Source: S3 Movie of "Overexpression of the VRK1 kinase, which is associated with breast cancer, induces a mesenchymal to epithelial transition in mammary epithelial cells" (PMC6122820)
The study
VRK1 is a mainly nuclear serine/threonine kinase linked to cell proliferation. The authors stably overexpress it in cultured mammary epithelial cells and test what this does to cell migration, invasion, shape and growth.

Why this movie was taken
It is one of three scratch-wound movies of MCF10A cells (non-transformed human mammary epithelial line): empty vector, 3XFLAG-tagged VRK1, and, here, 3XFLAG-tagged VRK1 D177A, a kinase-dead form that serves to test whether any effect needs kinase activity. A confluent monolayer was scratched with a 200 µl pipette tip, washed, and filmed live at 10X. The image is greyscale transmitted light with no fluorescent marker; a single field is shown, with black bars at the sides. By the caption, images were taken every 30 min for 18 h; the file has many more frames than that, so frames are repeated. No clock or scale bar is visible in the frames supplied.

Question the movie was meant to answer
How do the cell sheets on either side of a scratch behave over 18 h when the cells express kinase-dead VRK1, and how does the width of the gap compare between start and end?

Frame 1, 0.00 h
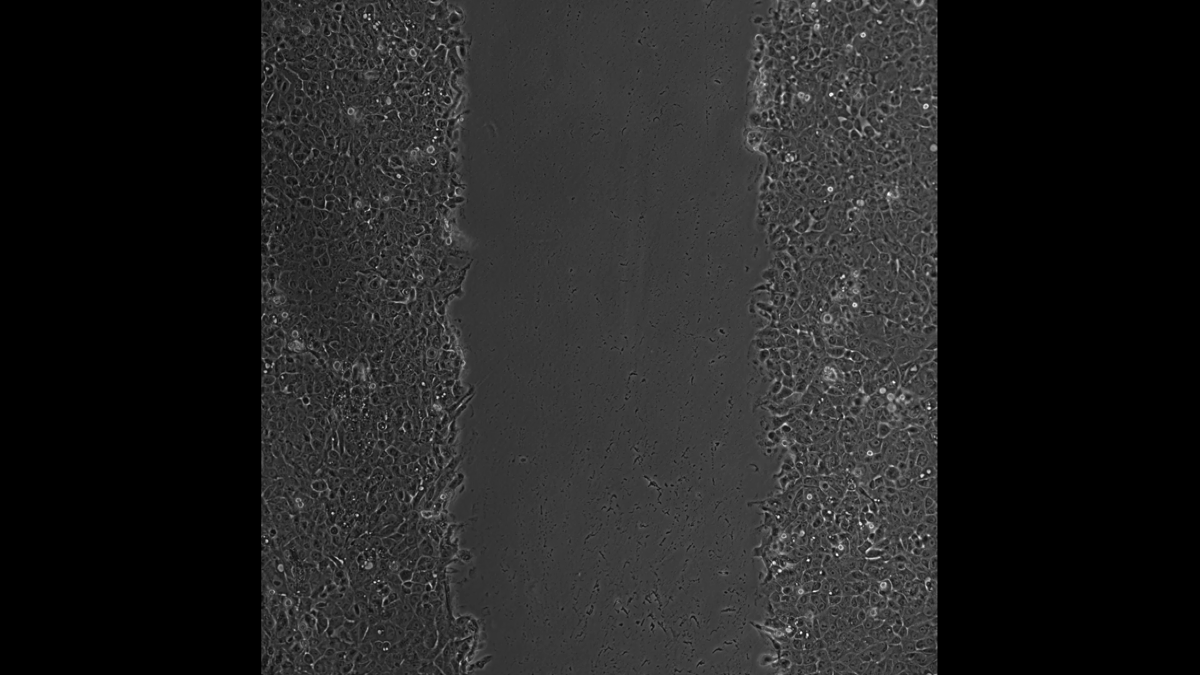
MCF10A cells form an epithelial sheet held together by E-cadherin junctions and anchored to the substrate through integrins. Scratching gives the border cells a free edge. In such epithelia, they typically respond over minutes to hours with Rac-driven lamellipodia and new adhesions, pulling on followers through their junctions, while EGF-family signalling through ERK helps spread motility backward. Proliferation can add cells over 18 h, but early closure is mostly migration and spreading. By the caption these cells carry kinase-dead VRK1 (D177A), so the movie asks how the sheet advances when the added protein cannot phosphorylate substrates. Endogenous VRK1 is presumably still present, so this is not a loss of VRK1 activity, and any effect must be judged against vector and wild-type cells. The deposited empty-vector movie shows an overlapping field of this same wound, so it cannot serve as that control, and the genotype of this field rests on the caption alone.

The sheet has just been wounded and has barely begun to respond. Both sides are densely packed, polygonal cells with phase-bright borders, and the cell-free gap takes up a little over 40% of the imaged width. The margins are ragged, with torn, compact cells and a few pointed projections but no broad lamellipodia, suggesting mechanical damage more than organised migration. Small dark remnants in the gap are probably cell or matrix residue. Scattered round, bright cells could be mitotic, dying or loosely attached; one frame cannot distinguish these.

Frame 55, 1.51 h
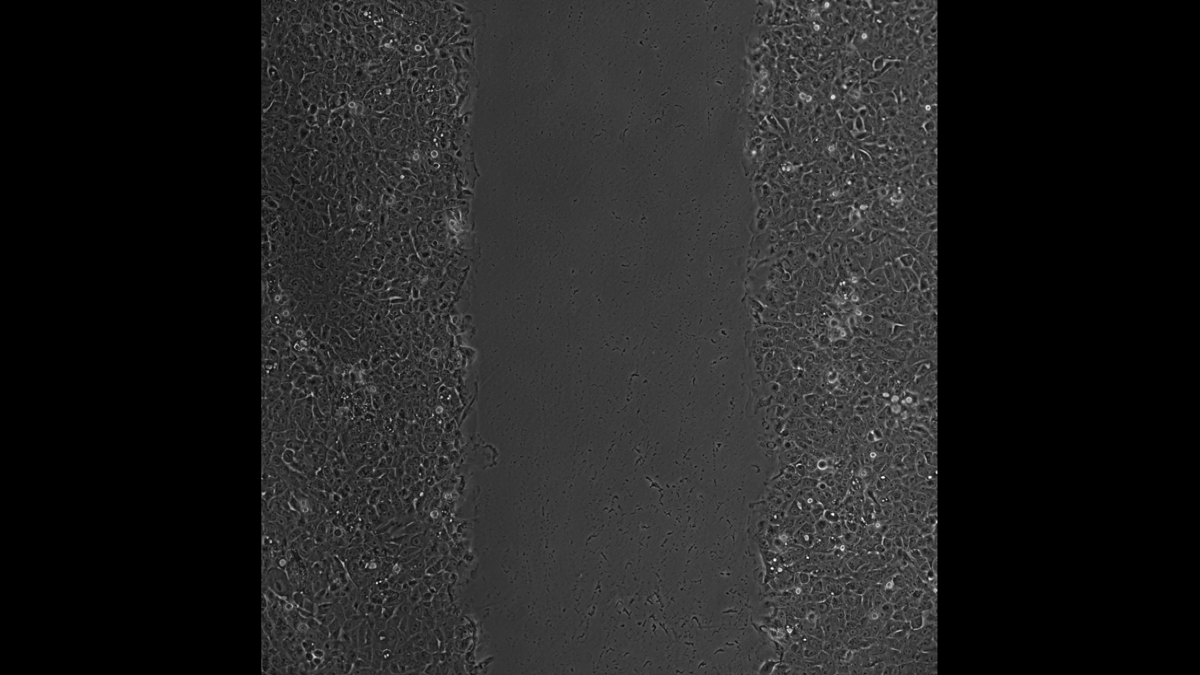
The border cells have begun to crawl into the wound, mostly by spreading rather than by moving the whole sheet. On both sides the torn, compact margin has flattened into thin, smoother-edged lamellae, and the gap has narrowed by somewhat under a tenth. Bright halos at the margin have faded, which in phase-type contrast fits cells thinning as they spread. Landmarks deeper in the sheet, such as a cluster of round cells, have hardly moved, so followers are not yet visibly being pulled forward. Rac-driven, Arp2/3-branched actin and new integrin adhesions probably power this first spreading; neither is labelled here.

Flattening was already visible on one side by 0.5 h, and by 1.5 h a ruffled, fan-like protrusion reaches ahead of the opposite margin. By the caption these cells carry kinase-dead VRK1, so cells with it can start a wound response; whether they do so at a normal rate needs an independent vector control. A round cell appearing within the sheet by about 1 h could be entering mitosis, but no division is seen.

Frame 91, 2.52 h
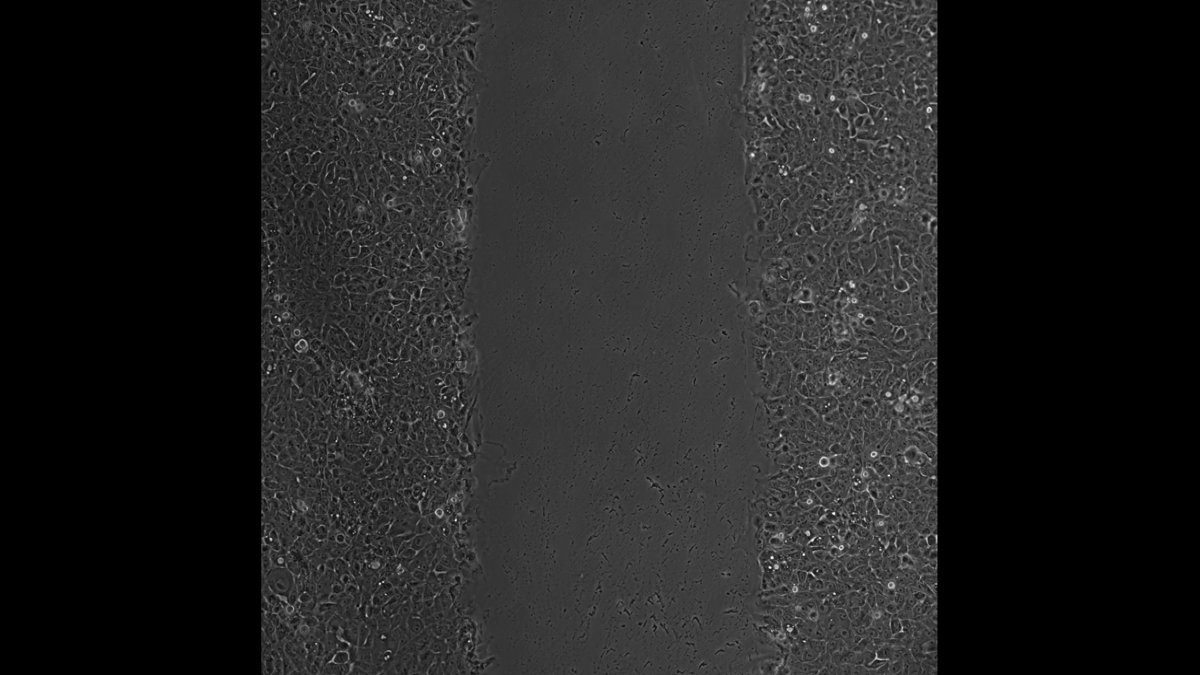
The border cells are still extending protrusions rather than advancing as a coordinated sheet. The gap has narrowed by only a few percent in this hour, less than in the first phase of flattening. The fan-like protrusion has reached further into the wound and become thinner and more irregular, while new thin projections emerge elsewhere on both margins. Neighbouring stretches barely advance, so the front is uneven. Strong forward pushes may be limited to a few leader-like cells with active Rac, held back by adhesion and tension through junctions to their followers.

The cells just behind the front have mostly kept their places, with at most slight forward shifts, so clear collective migration has not yet begun. A bright, rounded cell inside the sheet flattened between 1.5 and 2 h, possibly after division, but no daughters can be distinguished. Another round cell stays bright and nearly fixed throughout, so rounding alone cannot be counted as mitosis. Protrusion continues with kinase-dead VRK1 present, but this says nothing yet about its effect on speed.

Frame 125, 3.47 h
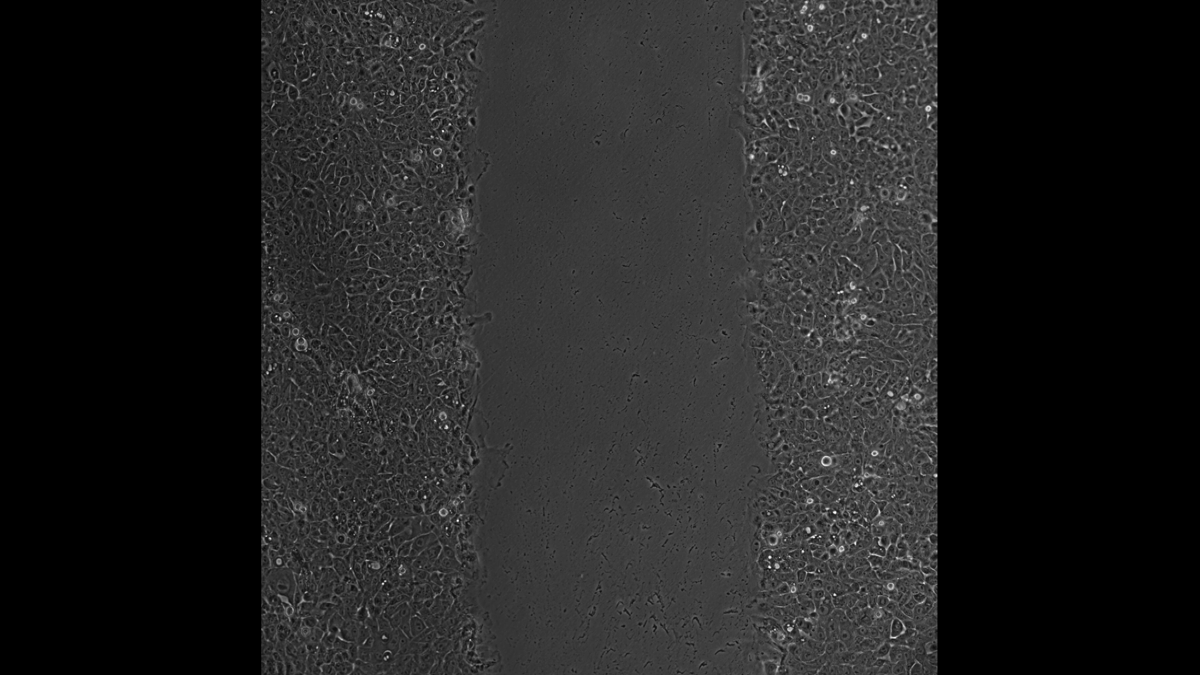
The border cells are testing the bare surface with protrusions that do not all last, so edge activity still brings little net closure. The fan-like protrusion noted earlier has changed outline and drawn back slightly at its tip. A spike on the opposite margin has gone, leaving a faint ruffled edge, while a new slender projection has emerged elsewhere. Cycles like these probably reflect actin pushing membrane out, with actomyosin contraction or weak adhesion pulling it back when integrin contacts fail to mature. The gap is almost unchanged. All this appears in a single step near 3 h, so the pace within it is unresolved.

Behind the front, cell borders rearrange while fixed-looking round cells barely shift, suggesting local shape changes rather than collective advance. Several large rounded cells in one sheet have lost their bright outlines and flattened or blended into their neighbours. Mitotic exit could explain some, but no daughter pairs can be identified, so proliferation cannot be inferred.

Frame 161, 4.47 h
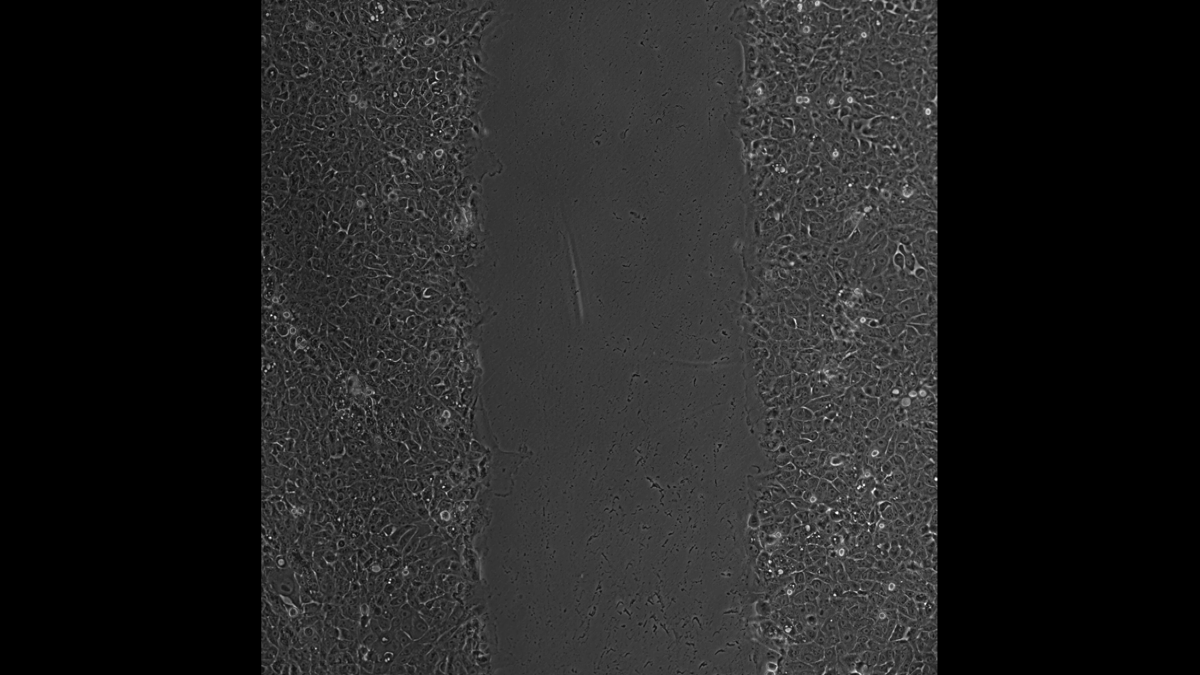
The border cells are turning some of their exploratory protrusions into forward reach, while the sheets behind gain little ground. The fan-like protrusion that had drawn back has re-extended farther than before as a thin lamella with a ruffled edge, and a smaller one higher on the same margin has also lengthened. The slender projection between them has retracted. Selective survival like this probably depends on whether Rac-driven actin growth is stabilised by maturing integrin adhesions. The gap has narrowed by only a few percent; two streaks that appear within it look like drifting debris, not cell processes.

In the opposite sheet, a few cells near the margin became bright-edged by 3.6 h and blended back by 4.1 h, when two deeper cells gained bright outlines. These changes suggest brief local contraction or junction remodelling. A large, bright round cell had become smaller and elongated by 4.1 h; this could be division or respreading, but two daughters are not resolved.

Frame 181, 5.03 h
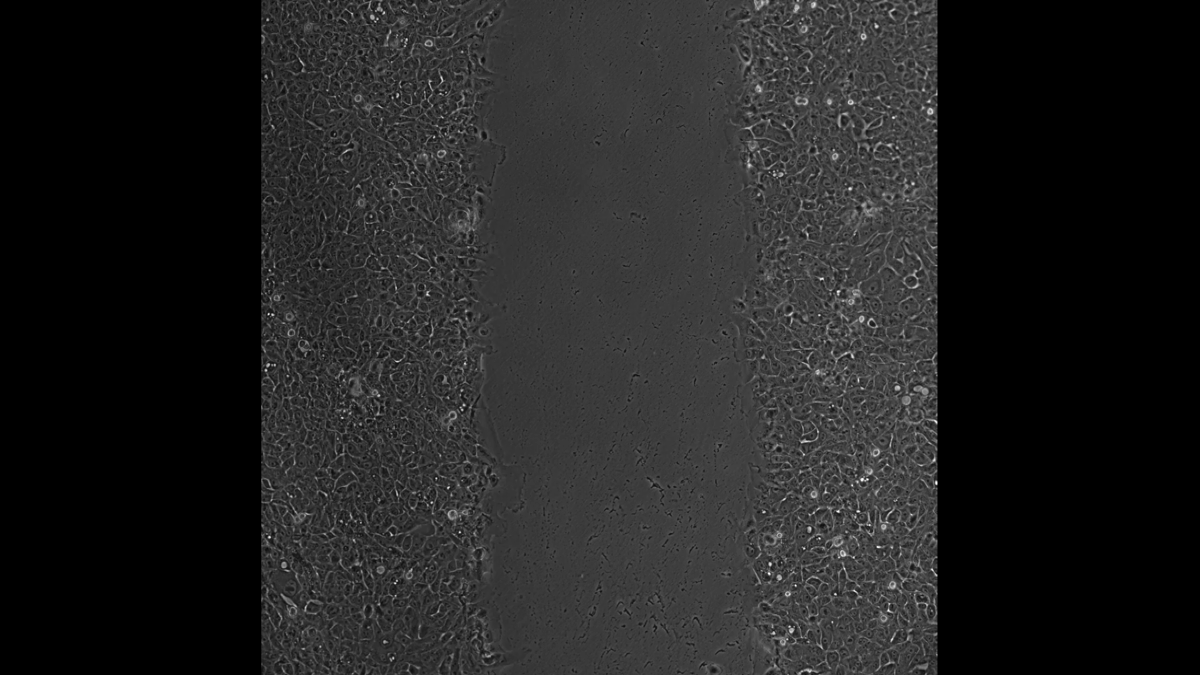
The border cells are now widening their forward protrusions along the wound edge, a steadier way of gaining ground than sending out isolated spikes. The smaller protrusion higher on the margin has spread into a broad lamella with a ruffled front, and thin lamella now fills some of the recesses beside it. The lower fan has become fainter and narrower but stays ahead of its neighbours. Branched actin growth with new integrin adhesions probably drives this widening. The gap narrows by only a few percent.

Behind this margin, several round cells have shifted slightly toward the wound while a deeper cluster stays put. This may be the first hint of followers being pulled along, though loosely attached cells could simply drift.

In the opposite sheet, an oval bright cell loses its bright outline by 4.56 h without resolvable daughters. Deeper bright-edged cells change from compact to stretched outlines, and one rounded profile is present there by 5.03 h, suggesting local contraction. A blurred round body over the gap at 4.56 h is gone by 5.03 h, consistent with a floating, detached cell.

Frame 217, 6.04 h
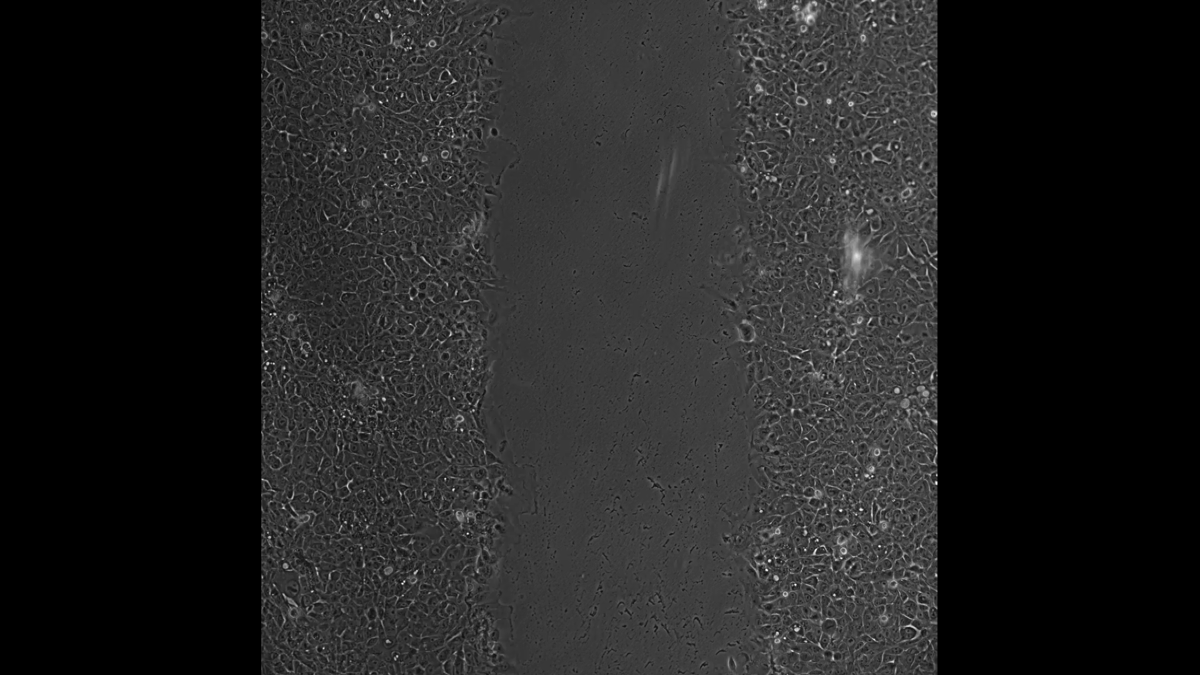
Followers in both sheets are now moving with their border cells, so part of the advance is becoming collective. In the left sheet cells shift wound-ward all along the margin, fastest low down, and the movement fades with depth, a gradient that fits pulling through cell junctions better than the random drift I allowed for earlier. Leaders also push on: both broad lamellae reach farther, and another thin one opens lower on the margin.

The opposite sheet is uneven. Behind the middle of its margin, cells shift about as fast as those across the wound, but farther up they move about half as fast and low down they hardly move. Its border cells mainly send out slender projections. One cell at the edge has become rounded and bright-rimmed by 6.04 h, with a dark bar across its centre like a metaphase plate, so mitotic entry is likely. The gap narrows by roughly 5%.

Near the advancing margin, a round cell and a smaller round body that lay apart come to lie side by side by 5.53 h; two bodies converging is not division. In the opposite sheet, the deep rounded profile is gone by 5.53 h and its bright-edged neighbours have lengthened or dimmed, consistent with relaxed contraction.

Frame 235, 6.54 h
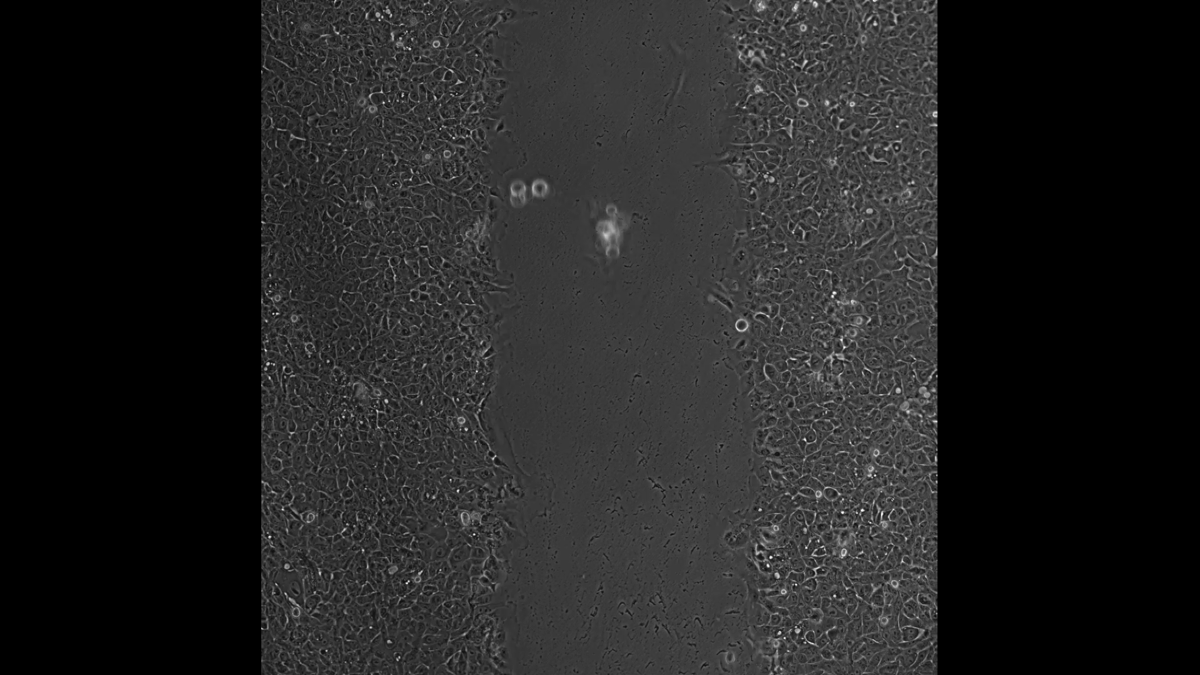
Both sheets keep moving as connected groups, unevenly along their length. The left sheet's cells shift wound-ward at every height, fastest low down and including some well behind the front, which fits pulling forces spreading backward through junctions. Low on this margin, border cells have elongated along a smooth, concave edge leading toward the lower fan. This suggests tension between a leader and its neighbours, perhaps from an actomyosin bundle, which is unlabelled here. The lower fan has advanced only slightly, and the gap shrinks by only a few percent.

In the opposite sheet, cells behind the middle of the margin also shift wound-ward, nearly as fast as those across the wound, while those low down barely move. Its border cells are active: one slender projection is now more distinct, and nearby a thick, elongated cell leans into the gap. The edge cell that had begun rounding is now a compact, bright sphere, as expected of a cell held in mitosis; loss of adhesion is the weaker alternative. The two round bodies near the left margin remain adjacent. The blurred round bodies over the gap are probably floating cells, not migrants.

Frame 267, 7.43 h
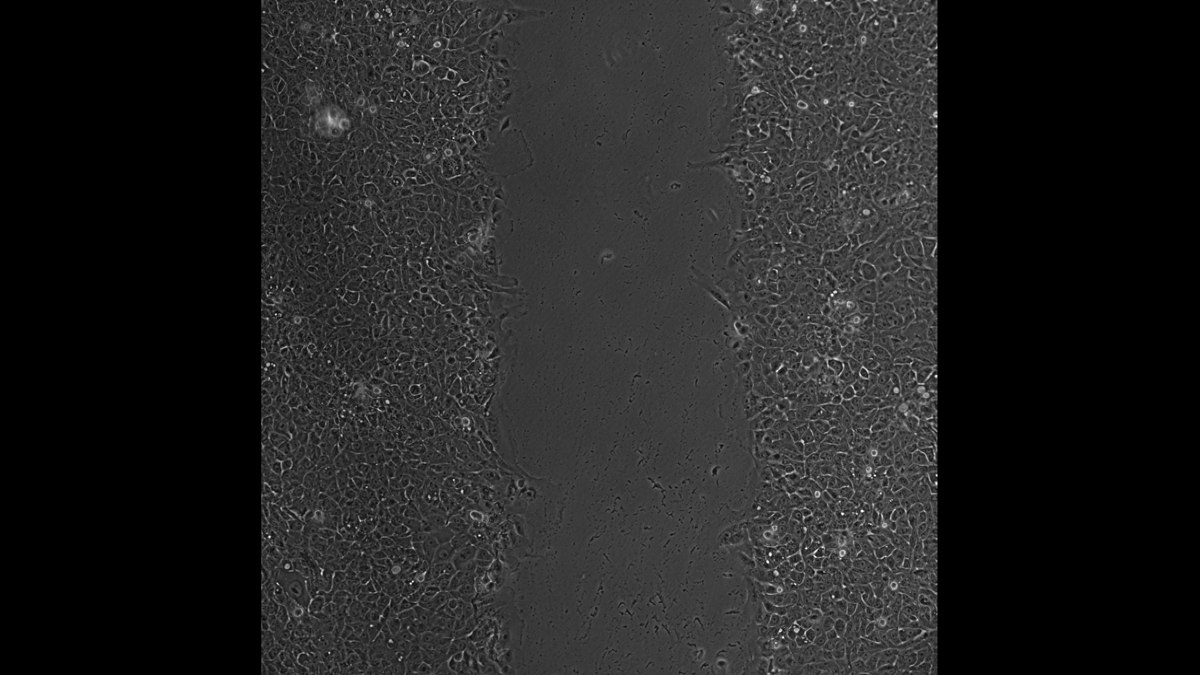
Both sheets continue to advance as linked groups, and a cell at the wound edge appears to divide. The left sheet's followers shift wound-ward along the whole margin, with the lower half about a third faster than the upper; higher up the broad lamella also expands markedly, so spreading and pulling go on together. Movement falls off with depth, as expected if traction passes back from junction to junction. A finger-like protrusion lower on this margin also becomes clearer and longer. These changes appear together near 7.1 h.

On the opposite margin, the leaning cell has stretched farther into the gap and the slender projection has lengthened slightly. Cells behind the middle of this margin move about as fast as their counterparts across the wound, while those low down still lag. The bright edge sphere has become two dark bodies pressed together in a heart-shaped bright outline, most likely daughters at the end of mitosis. The two round bodies near the left margin now overlap as one oval profile. The gap narrows by only a few percent.

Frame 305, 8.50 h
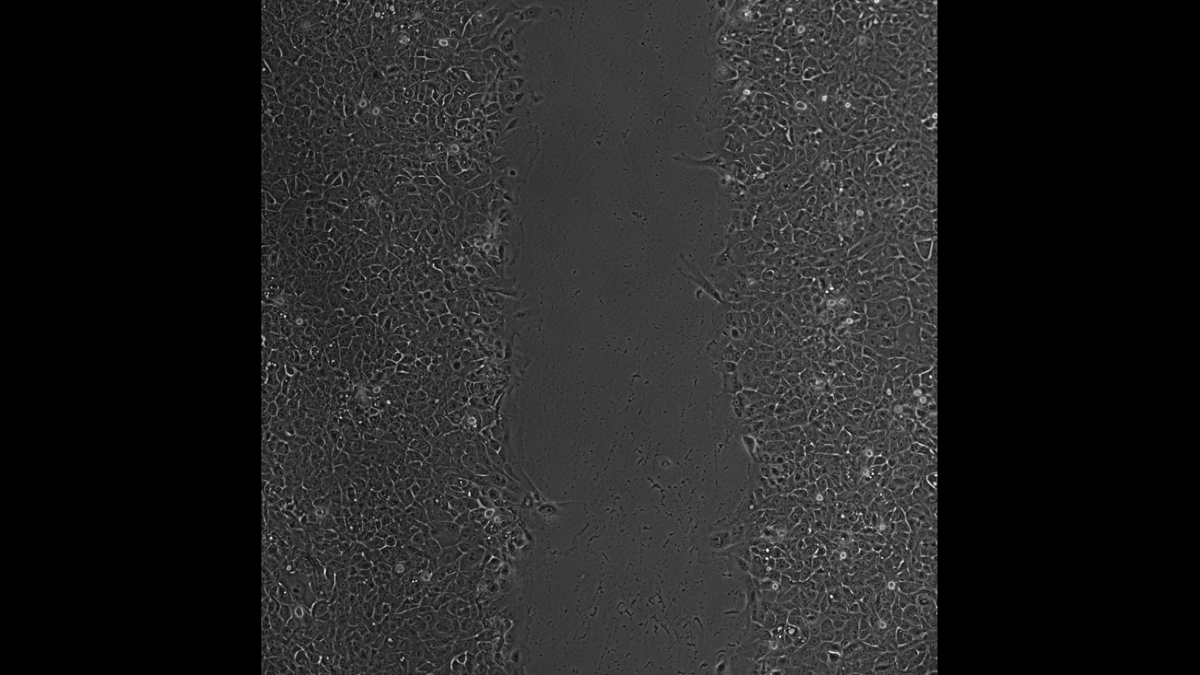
The middle of the opposite sheet is now clearly moving as a group. There, round cells well behind the front shift wound-ward together, while those above and below move much less. The margin advances with them, and the leaning cell and slender projection reach farther into the gap. This fits traction being passed back through junctions to followers, a build-up rather than a sudden start.

On the left, the lower fan has matured from a protrusion into a migrating leader group: cell bodies now sit where thin lamella lay before, and a fine process extends well ahead. Followers at all heights shift wound-ward at similar speed, so this leader group does not move its own neighbours faster than lamella-bearing cells move theirs. The finger-like protrusion is less distinct as neighbouring lamella spreads around it.

With both sheets contributing, the gap narrows by nearly a tenth over these two half-hour images, about the pace of the hour before. No new division is resolved.

